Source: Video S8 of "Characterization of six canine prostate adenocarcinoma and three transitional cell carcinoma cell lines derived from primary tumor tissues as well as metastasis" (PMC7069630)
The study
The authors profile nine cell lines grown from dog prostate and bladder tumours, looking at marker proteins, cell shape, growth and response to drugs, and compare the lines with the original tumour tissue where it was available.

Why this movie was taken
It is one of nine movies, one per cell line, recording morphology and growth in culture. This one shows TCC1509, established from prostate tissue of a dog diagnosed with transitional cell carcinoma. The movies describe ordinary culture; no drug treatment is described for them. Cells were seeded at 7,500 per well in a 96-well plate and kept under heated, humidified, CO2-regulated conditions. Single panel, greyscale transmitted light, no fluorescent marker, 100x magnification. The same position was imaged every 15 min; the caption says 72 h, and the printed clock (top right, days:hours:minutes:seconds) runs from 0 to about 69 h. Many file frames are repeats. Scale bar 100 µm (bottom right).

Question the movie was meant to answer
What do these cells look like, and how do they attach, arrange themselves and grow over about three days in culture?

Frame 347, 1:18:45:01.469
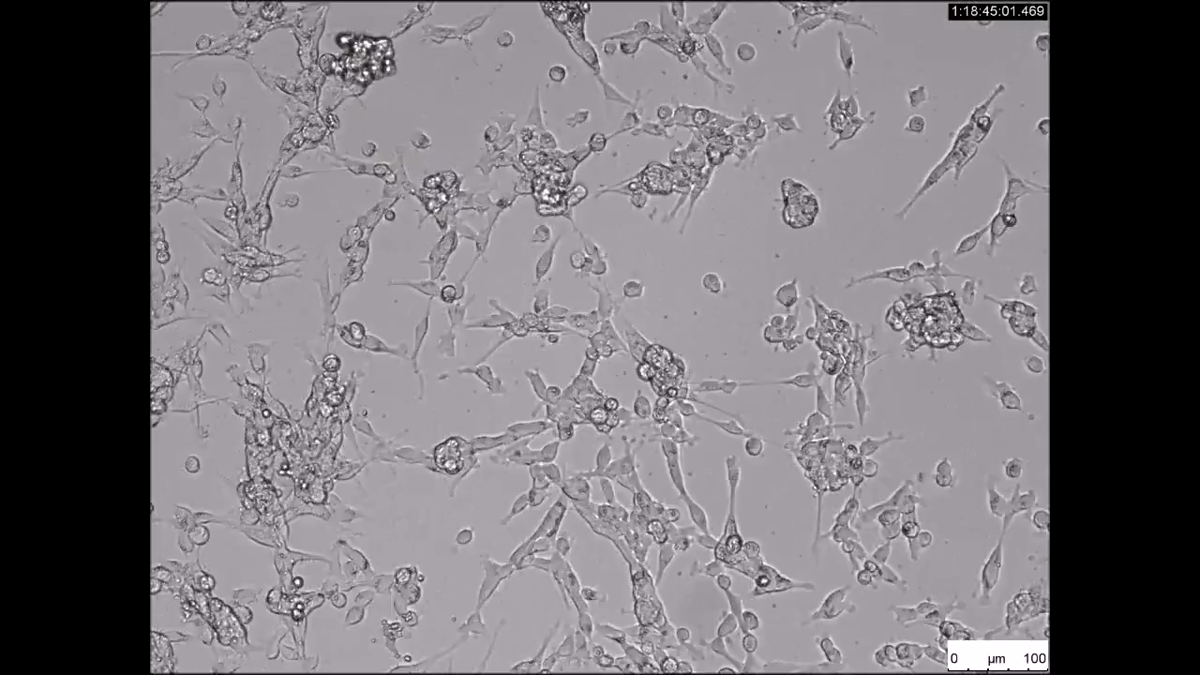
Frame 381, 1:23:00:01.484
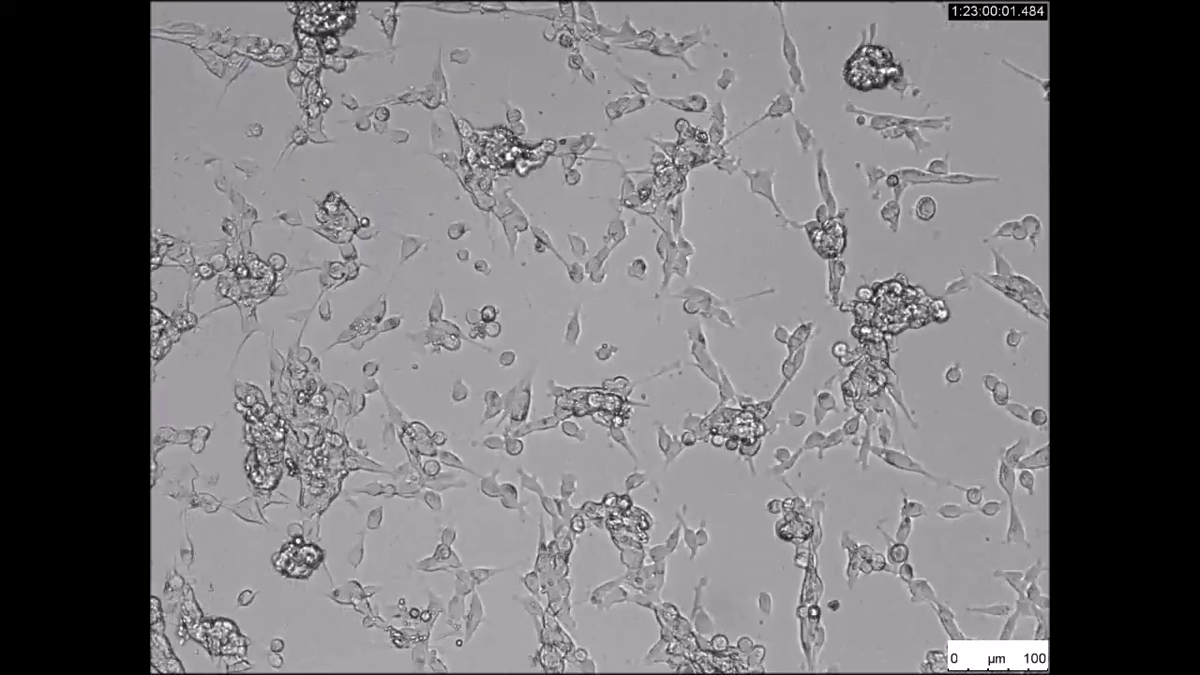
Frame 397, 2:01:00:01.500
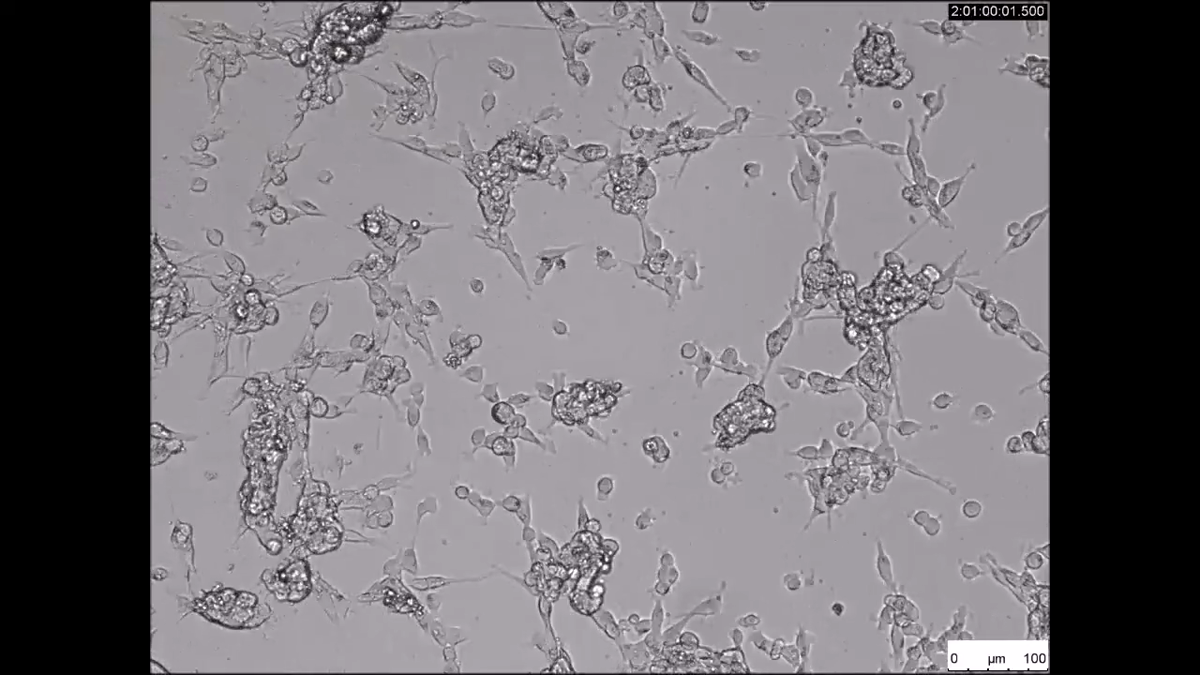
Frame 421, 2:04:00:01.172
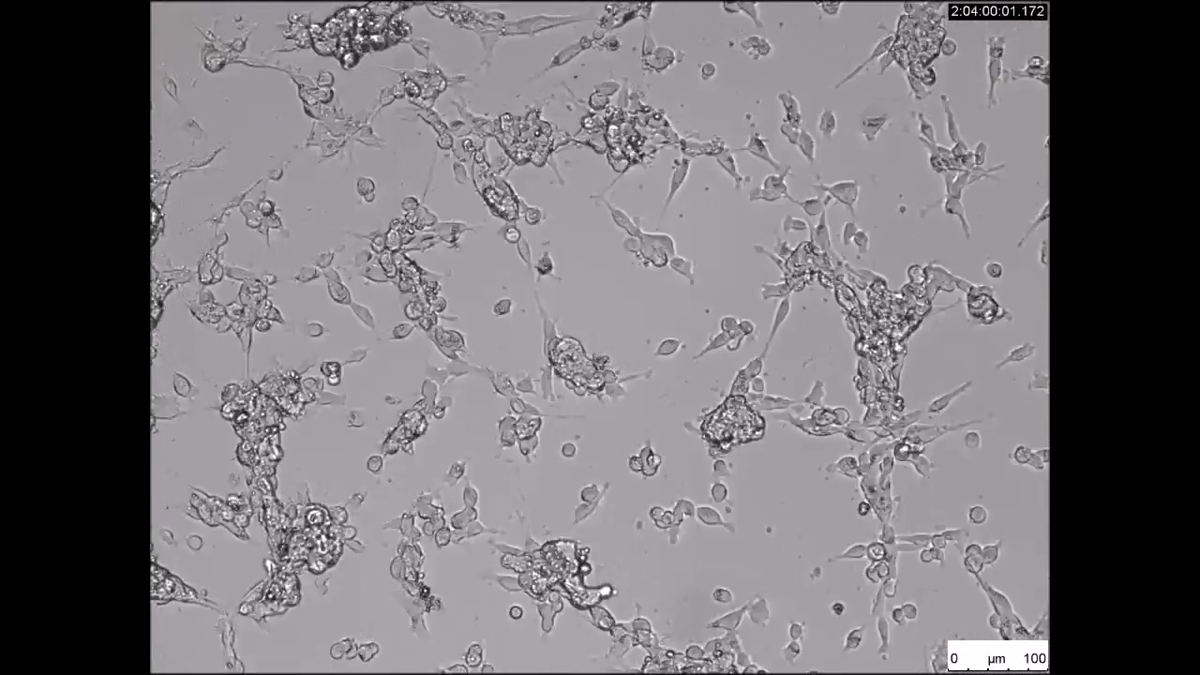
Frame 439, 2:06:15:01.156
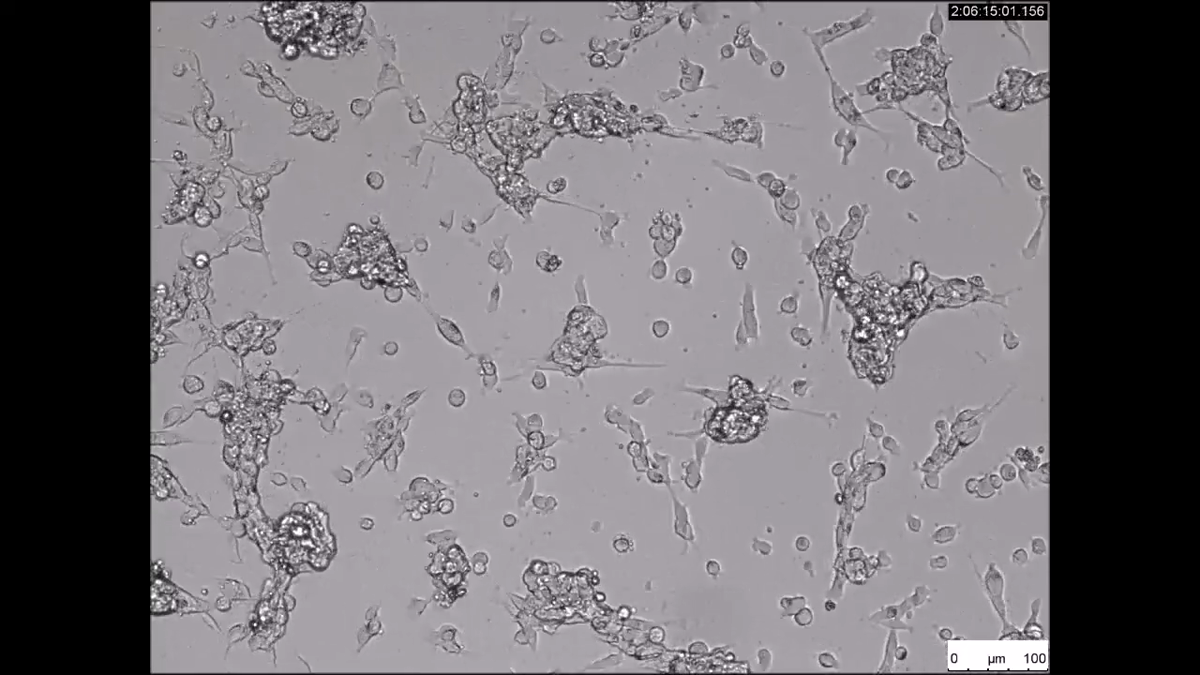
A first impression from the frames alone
A spread cell network collapses into compact aggregates while substrate is still free. Frames: at 1:18:45 the cells form mounds joined by spindle strands. By 2:21:15 they form dense, rounded mounds separated by wide bare areas, and the notes record covered area slipping from about 43% to 38%. Known: tissues dewet when cohesion and contractility exceed substrate adhesion. Inference: this untreated culture crosses such a balance late, rather than only failing to spread from the start. Density, medium exhaustion, matrix degradation or a change in cell state could all be the trigger, and the background names none of them.

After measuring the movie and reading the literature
Dog tumour cell network retracts into separate mounds
In one untreated culture of a dog tumour cell line, cells spread and link into a network for about 45 hours, then gather into thick separate clumps and give up more than a quarter of the surface they had covered, while a similar clump-forming line in the same study ends with more surface covered.

Cause and mechanism are untested: this is one field of one line, with no force, height or cadherin measurement and no perturbation.

What is seen is clear. TCC1509 cells begin scattered, link into strands carrying mounds, and end as compact clumps separated by bare plastic. Cover rises from 14% to 43% at about 44.8 h and then declines to 31%, more than the first reader noted. Three thresholds agree and four of four quadrants end lower, although one partly recovers near the end. The network fragments: its largest piece falls from 86% to 16% of cell area, with large swings in between. My drift test was biased by the fixed scale bar and clock.

Where does the area go? Thin cell area falls from 31% to 13%. Until about 58 h mound area grows, from 11.5% to 17.4%, and mounds become more strongly textured. In both regions I viewed closely, strands break or shorten beside rounding mounds. That fits cells piling up. After 58 h thin area keeps falling but mound footprint does not grow, so roughly half of the total loss could be taller mounds, detachment or export; the movie cannot tell.

Do single cells also let go? The tests disagree. A pooled count of isolated cells shows no rounding after the peak (n = 100, 116 and 234), but a smaller per-frame measure does, and isolated cells shrink slightly. Since no medium change is described for the movies, while growth curves had one at 48 h, failing adhesion from spent medium remains a serious contributor.

The idea of crossing a late balance is only partly supported. Mounds appear at about 13 h and expand at nearly the same rate before and after the peak, so the reversal looks like recruitment overtaking spreading rather than a sudden switch. Dewetting describes the outcome, not a demonstrated mechanism.

None of the five other lines opened does this. Adcarc1258, which the authors group with TCC1509, makes mounds but ends at 75% cover after a small dip. TCC1509 is E-cadherin positive and Adcarc1258 negative, consistent with published work on cohesion and tension. Yet the four sheet-forming lines are also E-cadherin positive, so cadherin could matter only together with poor anchoring.

The paper already reports aggregation with density and later detachment for both lines. What remains is the timed rise and fall of cover and the contrast between two lines: a confirmed instance of a known behaviour, of modest interest.

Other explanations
1) Late loss of substrate adhesion from medium exhaustion, acidification or evaporation. For: debris and loose cells rise and one shape measure rounds: fraction with aspect ratio >1.8 falls 0.37 -> ~0.16 and median 1.55 -> 1.25 from peak to end (few cells per frame); isolated-cell area falls 438 -> 405 px; no medium change is described for the movies, whereas growth curves had one at 48 h. Against: the larger pooled count does not round (aspect ratio >1.5: 0.40, n=100; 0.40, n=116; 0.38, n=234), and Adcarc1258 under the same stated protocol ends more spread. The two shape tests disagree, so this is open: ~45% as contributing trigger, overlapping the main reading. 2) Death, detachment or export accounts for most missing area. For: specks roughly double to triple over the movie but mostly before the peak (3.1 -> 3.4 after it); the authors report later detachment of aggregates; mound footprint stalls after 58 h. Against: mounds are still present. ~25%. 3) Focus or threshold artefact. Against: overlays, three thresholds, four quadrants. <5%. 4) Chance of a single field: ~10%; only another field could exclude it. 5) Abrupt change of cell state or matrix degradation: no step in mound growth; ~10%.

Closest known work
Nearest is the source paper PMC7069630 (opened): same line and movie, reports low anchoring, density-dependent aggregation and later detachment. Left as new: the measured rise then fall in cover (~45 h peak) and the contrast with Adcarc1258. Nearest outside: PMC8514103 (opened, passages): RAS-induced MCF10A islands on soft gels lose matrix adhesion, raise tension and retract from 2D to 3D, blocked by ROCK or myosin inhibition; it cites earlier work where E-cadherin overexpression set up dewetting. Same endpoint; differs in confined epithelium, induced oncogene and measured forces. That earlier study (PMC6753015) could not be opened. PMC4223027 (opened, passages): weakly adherent LNCaP aggregates on collagen IV or laminin over 96 h; coating-dependent, no late cover loss in passages read. PMC7189542 (opened, passages): a CT1258 subclone forms clusters. PMC11908352 (opened, passages): wetting and tissue fluidity in a breast line.

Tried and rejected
Threshold and focus artefacts rejected. Single-cell rounding as cause: tests conflict (a check for, a check against), left open. Abrupt rearrangement: no step in mound area. Drift test: uninformative because fixed overlays were in the crop. Block-matching speed (~5-7 px per 15 min, no clear change) is limited by failed matches and not used. Texture cover is unreliable for the flat sheet-forming lines, judged by eye. Debris counts cannot separate death from fragments. E-cadherin as sole predictor: contradicted by the spread E-cadherin-positive lines.

